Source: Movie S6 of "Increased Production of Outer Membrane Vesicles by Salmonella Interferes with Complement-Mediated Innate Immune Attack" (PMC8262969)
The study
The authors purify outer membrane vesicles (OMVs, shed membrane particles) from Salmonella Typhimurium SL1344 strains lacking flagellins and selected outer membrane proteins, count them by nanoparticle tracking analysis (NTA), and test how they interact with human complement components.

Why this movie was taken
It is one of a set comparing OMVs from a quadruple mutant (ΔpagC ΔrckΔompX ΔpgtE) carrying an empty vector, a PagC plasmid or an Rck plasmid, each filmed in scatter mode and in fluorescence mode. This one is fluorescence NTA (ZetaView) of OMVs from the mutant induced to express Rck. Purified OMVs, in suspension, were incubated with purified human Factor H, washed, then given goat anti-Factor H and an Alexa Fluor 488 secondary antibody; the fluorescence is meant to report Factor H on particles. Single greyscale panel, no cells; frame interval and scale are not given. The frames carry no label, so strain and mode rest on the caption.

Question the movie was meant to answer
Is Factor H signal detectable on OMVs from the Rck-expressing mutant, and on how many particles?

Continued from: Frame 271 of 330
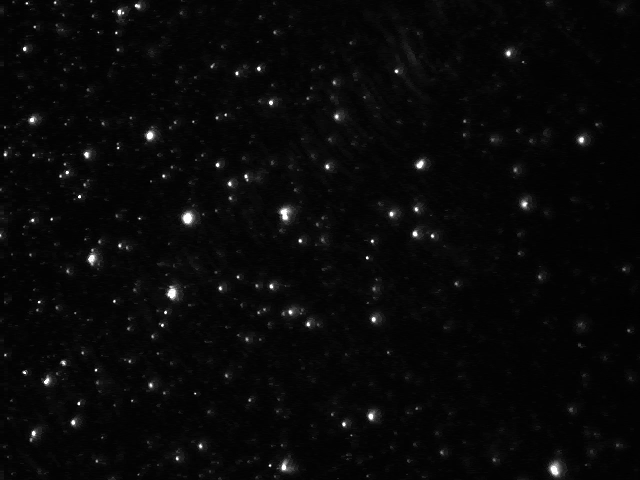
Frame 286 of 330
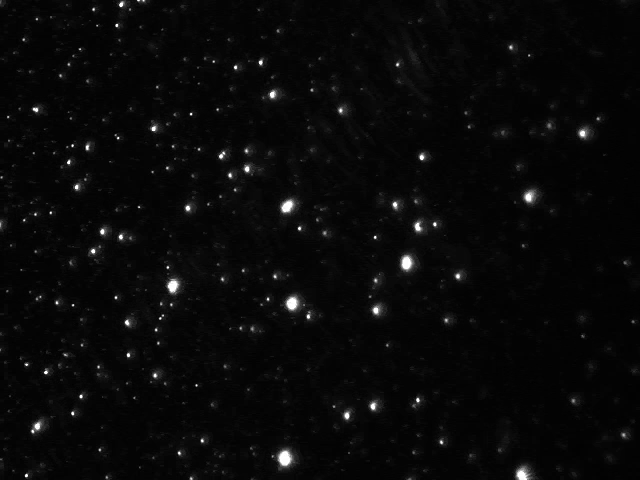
The vesicles of the tenth sample stay suspended and keep their Factor H signal, with most strong particles traceable and no progressive clumping. They creep together toward the upper edge until frame 285, then by frame 286 have jumped more than one and a half times as far as in the preceding 14 frames, the tenth mid-position jump on the instrument's cycle.

A very bright object is present below and right of centre at frame 286, where no strong signal preceded it, and another has come in at the lower edge. Both probably entered the light sheet or field during the recording pause, since new Factor H binding is unlikely after the wash. A particle below centre weakens by 281, then becomes very bright at 286, while the notched central object turns crescent-shaped, then elongated, as a tumbling cluster might.

One bright object near the lower edge fades out by 283 while edging slightly down and sideways, against the general drift. It probably left the light sheet. Its motion, unlike that of the smaller vesicles, may reflect settling of a heavy cluster or a different fluid layer. Rck dependence remains untested.

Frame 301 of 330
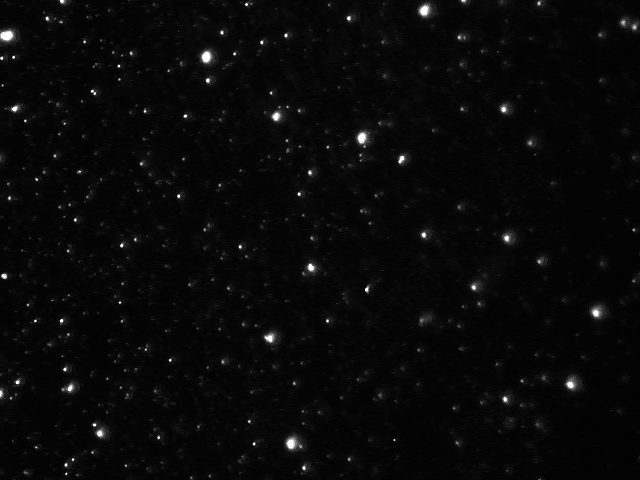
The vesicles of the tenth sample keep their Factor H signal and stay dispersed through frame 300, creeping only slightly toward the upper edge. At frame 301 the instrument has stepped to a new population. This tenth replacement on the 30-frame rhythm gives an eleventh position, as predicted, and strong and faint labelled particles have appeared at all eleven.

Two very bright objects slide sideways along the lower edge, the second coming into view at about frame 291. The first moves several times faster than nearby vesicles, which keep creeping upward. They are probably large clusters or aggregates in a different fluid layer, and show that the brightest objects need not behave like single vesicles.

The particle below centre that flared at 286 falls back by 287 to 289, is very bright again from 290 to 294, then weakens. Such repeated recovery argues against bleaching or Factor H loss and favours tumbling. The object first seen at 286 weakens gradually, consistent with a particle slowly leaving the sheet. One left of centre strengthens at 289 and still fluctuates.

The diagonal stripes are not evident after the step, so that stray light depends on position. Rck dependence remains untested.

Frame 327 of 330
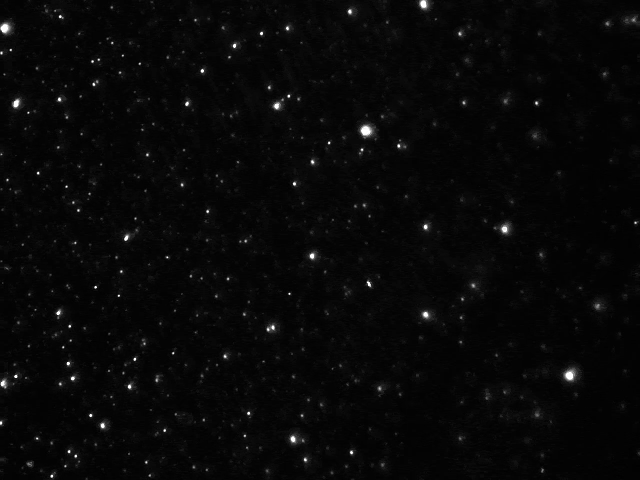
The vesicles of the eleventh sample stay suspended and keep their Factor H signal, with most strong particles traceable and no progressive clumping. They creep together toward the upper edge until frame 315, then by frame 316 have jumped somewhat farther than in the preceding 14 frames, the eleventh mid-position jump on the instrument's cycle. Drift is now only about a third of that in the fourth and fifth samples, so bulk flow in the cell has died down or differs between positions.

A particle right of and below centre is hazy at 301, very bright at 305, and then rises and falls repeatedly, strong at 313, weak at 318 and strong again at 321 and 326, too reversible for Factor H loss. A strong one toward the upper left fades from about 310 and is gone by 316, so bleaching, label loss or departure from the light sheet cannot be separated for it. Two others at times resolve into side-by-side spots; each may be a turning doublet of vesicles, counted sometimes as one particle and sometimes as two.

Signal attributed to Factor H is thus detectable on many particles at all eleven positions. How many are labelled, and whether Rck is responsible, still requires the scatter count and vector control.

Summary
Salmonella sheds outer membrane vesicles that carry surface proteins away from the cell. Rck on whole bacteria is known to bind Factor H, a brake on the alternative complement pathway (PMC3213152), so Rck-bearing vesicles could protect themselves or divert Factor H from the parent cell. Neither function is tested here. Factor H and antibodies were added before filming, so the movie samples label already retained.

Strong and faint particles are present throughout. The population is replaced every 30 frames, from frame 31 to frame 301, giving eleven probable instrument positions. Within each, particles jitter by Brownian motion, drift together toward the upper edge and stay dispersed, without field-wide fading or progressive clumping. Halfway through each position (between frames 15 and 16, 45 and 46, and so on to 315 and 316) the whole field jumps. Drift and random spread across the jump both match about 20 unrecorded frames, longer near 166, so recording probably pauses while vesicles keep moving. Drift slows in the last positions. Individual particles flicker within single frames, too fast for diffusion through the light sheet and best explained by tumbling or changing interference. The brightest objects change outline repeatedly (111–119, 211–239), and a few move differently from their neighbours (256–270, 286–300), as clusters or aggregates might.

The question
Partly. At one fixed threshold about 300 particles per field are detected, from about 260 to 370 across the eleven positions, against about 60 in the companion vector movie filmed in fluorescence mode and about 400 with PagC. Taken at face value, signal is widespread and exceeds the vector control. These are visible numbers, not concentrations or labelled fractions, because dilution and camera settings are not given.

What the signal is remains doubtful. Equally bright particles change by about 20 per cent per frame here, close to 18 per cent for vector OMVs in scatter mode but far from 5 per cent for vector OMVs in fluorescence mode. Changing stars, crosses and fringes (196, 211–239) also resemble the scatter movie. Much of the light is therefore probably scattered laser light. The Rck movie captioned as scatter shows steadier particles and outlines, so an exchange of the two captions is possible, but the frames cannot prove it. The original instrument files and a no-Factor H control are needed before counting these particles as Factor H-positive or crediting Rck.

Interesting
1. Particle signal varies widely at every position. Vesicles may differ in size, Rck load or Factor H occupancy, so a minority might carry most of the regulator. The variation is clear, but its cause is uncertain because tumbling and scatter also change brightness. PagC itself promotes vesicle production (PMC11322160), so comparing constructs needs counts per vesicle. Nanoscale flow cytometry with Rck and Factor H co-labelling would test this.

2. Some bright objects reshape while drifting (211–239), others resolve into paired spots (301–327), and a few rise or slide several times faster than their neighbours. Vesicles may associate naturally, or bivalent antibodies may crosslink them. Clustering is moderately likely; its origin is unknown. Cryo-electron microscopy before and after antibody, or directly labelled Factor H or Fab fragments, would separate these.

3. The signal persists after washing, without field-wide loss at any position. Factor H might leave slowly, or antibodies might hold it in place; scattered light would also persist unchanged. Confidence in slow release is low. Surface plasmon resonance on captured vesicles without antibodies would measure dissociation, and Factor I cofactor assays would test whether bound Factor H still works.

